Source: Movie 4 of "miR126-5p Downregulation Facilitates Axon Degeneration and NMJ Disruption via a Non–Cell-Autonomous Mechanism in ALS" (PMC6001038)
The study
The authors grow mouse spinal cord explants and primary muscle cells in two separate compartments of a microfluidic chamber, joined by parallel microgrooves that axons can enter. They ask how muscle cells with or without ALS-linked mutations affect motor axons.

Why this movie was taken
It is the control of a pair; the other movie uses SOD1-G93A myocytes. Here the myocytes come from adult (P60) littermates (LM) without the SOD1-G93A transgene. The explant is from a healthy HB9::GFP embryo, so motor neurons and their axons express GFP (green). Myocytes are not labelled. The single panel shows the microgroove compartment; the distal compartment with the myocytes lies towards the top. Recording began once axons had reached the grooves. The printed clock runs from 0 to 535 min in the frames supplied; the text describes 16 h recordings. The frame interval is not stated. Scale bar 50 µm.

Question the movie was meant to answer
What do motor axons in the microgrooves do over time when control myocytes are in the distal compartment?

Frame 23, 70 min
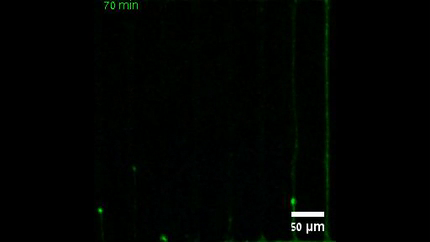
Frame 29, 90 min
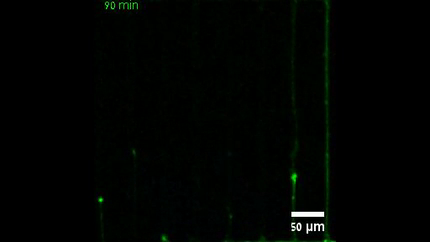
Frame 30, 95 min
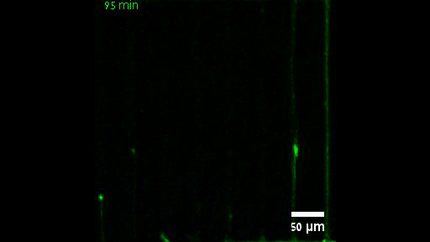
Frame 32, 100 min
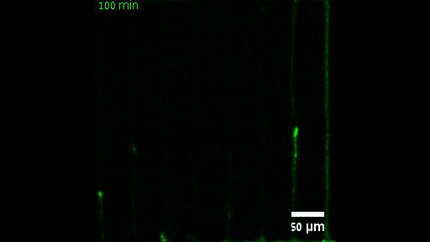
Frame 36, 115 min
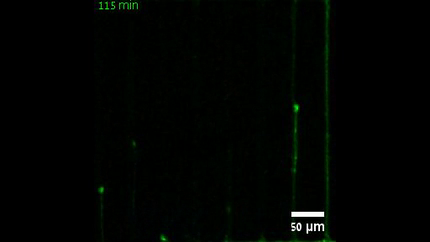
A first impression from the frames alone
Follower bulb surges about 100 µm in 15 min, far faster than any other tip, then brakes after passing the swelling. Seen: the bulb nearly stalls at 75-85 min, then moves about 34, 40 and 27 µm in successive 5 min intervals before returning to ordinary speed, while the free axons gain only a few µm. Peak speed is near 8 µm/min. Known: this is fast for a mammalian growth cone and above the 2-3 µm/min given in the notes for hippocampal actin waves. Inference: the pioneer membrane may offer a low-resistance track up to a local obstacle or anchor, a held-back tip may have been released, or a mass of axoplasm may have moved inside an existing process. It is a single event.

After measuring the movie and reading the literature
A stalled axon tip suddenly sprints 130 µm
In one recording, one of three tracked motor nerve tips, growing beside an older fibre in a narrow groove, crept for 35 minutes, shot forward about 130 micrometres in 20 minutes, and then slowed again; why it did so was not tested.

What could not be tested comes first. There is one surge, in one of three tracked tips, in one movie. There is no membrane label, no manipulation and only one image per 5 min. Cause and mechanism are therefore untested.

What is seen is solid. In this control movie a bright tip enters a groove already holding a dimmer axon. It creeps at 0.53 µm/min for 35 min, then covers 34.8, 43.7, 27.3 and 23.8 µm in four consecutive intervals, then returns to about 7 µm per interval. That is 130 µm in 20 min, peak 8.7 µm/min. The clock has no gap. Four of this tip's 47 intervals exceed 16 µm; none of 85 and 89 intervals of two free tips do, and those kept ordinary steps meanwhile. Compared with the same tip's fastest later steady run (1.7 µm/min), the surge is 3.7 times faster; against its later average, 6.6 times. The first reader's observation stands, with the surge 5 min longer than stated.

Is it a tip? The older axon ahead does not brighten. The bulb lies a few pixels to one side and later to the other. After it has gone, four of six segments of the line remain brighter than before, relative to a neighbour. These favour a second axon. Against this, the two most proximal segments fell back almost to baseline by the end, and the brightness near the stall site passed as a pulse. A bulge moving within an unseen thin process stays a serious rival.

Why did it move? The older axon alone does not explain it, since the same tip on the same track was slow before and after. The swelling is a weak brake: the fastest step ended there, but the tip ran about 51 µm further. Release of a held tip is a guess; the bend in the older axon is only suggestive.

It did not recur: 0 of 6 fronts in the paired SOD1-G93A movie reached this rate over 20 min (best 1.9-3.9 µm/min), though single steps there are too noisy to judge. Nothing follows about genotype.

The paper's text and Figures 2, 2-1 and 4 score crossing, not tip speed. The nearest opened paper, PMC8248161, describes pulsed growth of commissural axons up to 75 µm/h in the floor plate and cites stalls and 60-100 µm/h at the chiasm. Stop-and-go growth is thus known. What remains is one unusually fast instance in a motor axon beside another axon, modest until repeated.

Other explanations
1. Bolus or actin-wave-like bulge moving within a thin process already present (about 0.3). For: the two proximal segments return to baseline; signal at y 180-195 rises to 293 then falls to 69. Against: offset from the older line, lasting brightness in 4 of 6 segments, reversals at about 185-230 min. Published waves average 2-3 µm/min. A hidden thin leader cannot be excluded.
2. Older axon as a low-resistance track, alone (about 0.05). Against: same tip and track at 0.53 before and 0.98 µm/min after. It may be permissive; occupied versus empty grooves was not testable with one occupied-groove follower.
3. Swelling as obstacle. For: fastest step ends there; a static bright spot remains nearby. Against: about 51 µm of further fast travel.
4. Fluid flow or a moving cell (about 0.04): no jump in the two other tracked grooves; a trail stays attached.
5. Clock, drift, splice or display artefact (about 0.01): excluded by checks.

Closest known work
Nearest opened paper: PMC8248161: chick commissural growth cones advance in pulses of acceleration and deceleration, 5-75 µm/h in the floor plate; it cites saltatory growth with hours-long stalls and 60-100 µm/h at the optic chiasm. Same: slow phases and sprints. Left as new: one motor axon tip in a microgroove beside an older axon at about 390 µm/h over 20 min.
PMC4805541 (opened): actin waves 2-3 µm/min with growth spurts after they reach the tip; same bulb-and-spurt, but slower and within one neurite.
PMC4359927 (opened): similar HB9::GFP chamber; muscle speeds growth through grooves; no tip speed in passages read.
PMC5478281 (opened): axon shaft zippering under tension; no tip sprint in passages read.
PMC12293061 (opened): about 10 µm/h, roughly constant speed on micropatterns; contrasts.
PMC2278142 (opened): zebrafish fascicle axons 14 µm/h, positive axon-axon interactions.
PMC7347967 (opened): review of axon tip growth; no matching sprint in passages read.
PMC5544698 (search abstract only): bulk forward movement of the shaft accompanies elongation.
PMC6577247 (not in the open collection): not read.

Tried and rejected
Lost time, duplicates and drift: excluded. Bulb saturation: excluded. Redistribution of a fixed amount of GFP within view: not favoured, line signal rises about 30%, but the video is 8-bit, compressed and partly hidden by the scale bar. Buckling and recoil of the older axon: bend grew from x about 293 to 296 and was about 295 after, when the follower dominates the position; suggestive only. My first draft said the groove stayed brighter for hours everywhere: withdrawn, true in 4 of 6 segments. Comparable surge in Movie 3: none sustained over 20 min. A last literature search was refused.

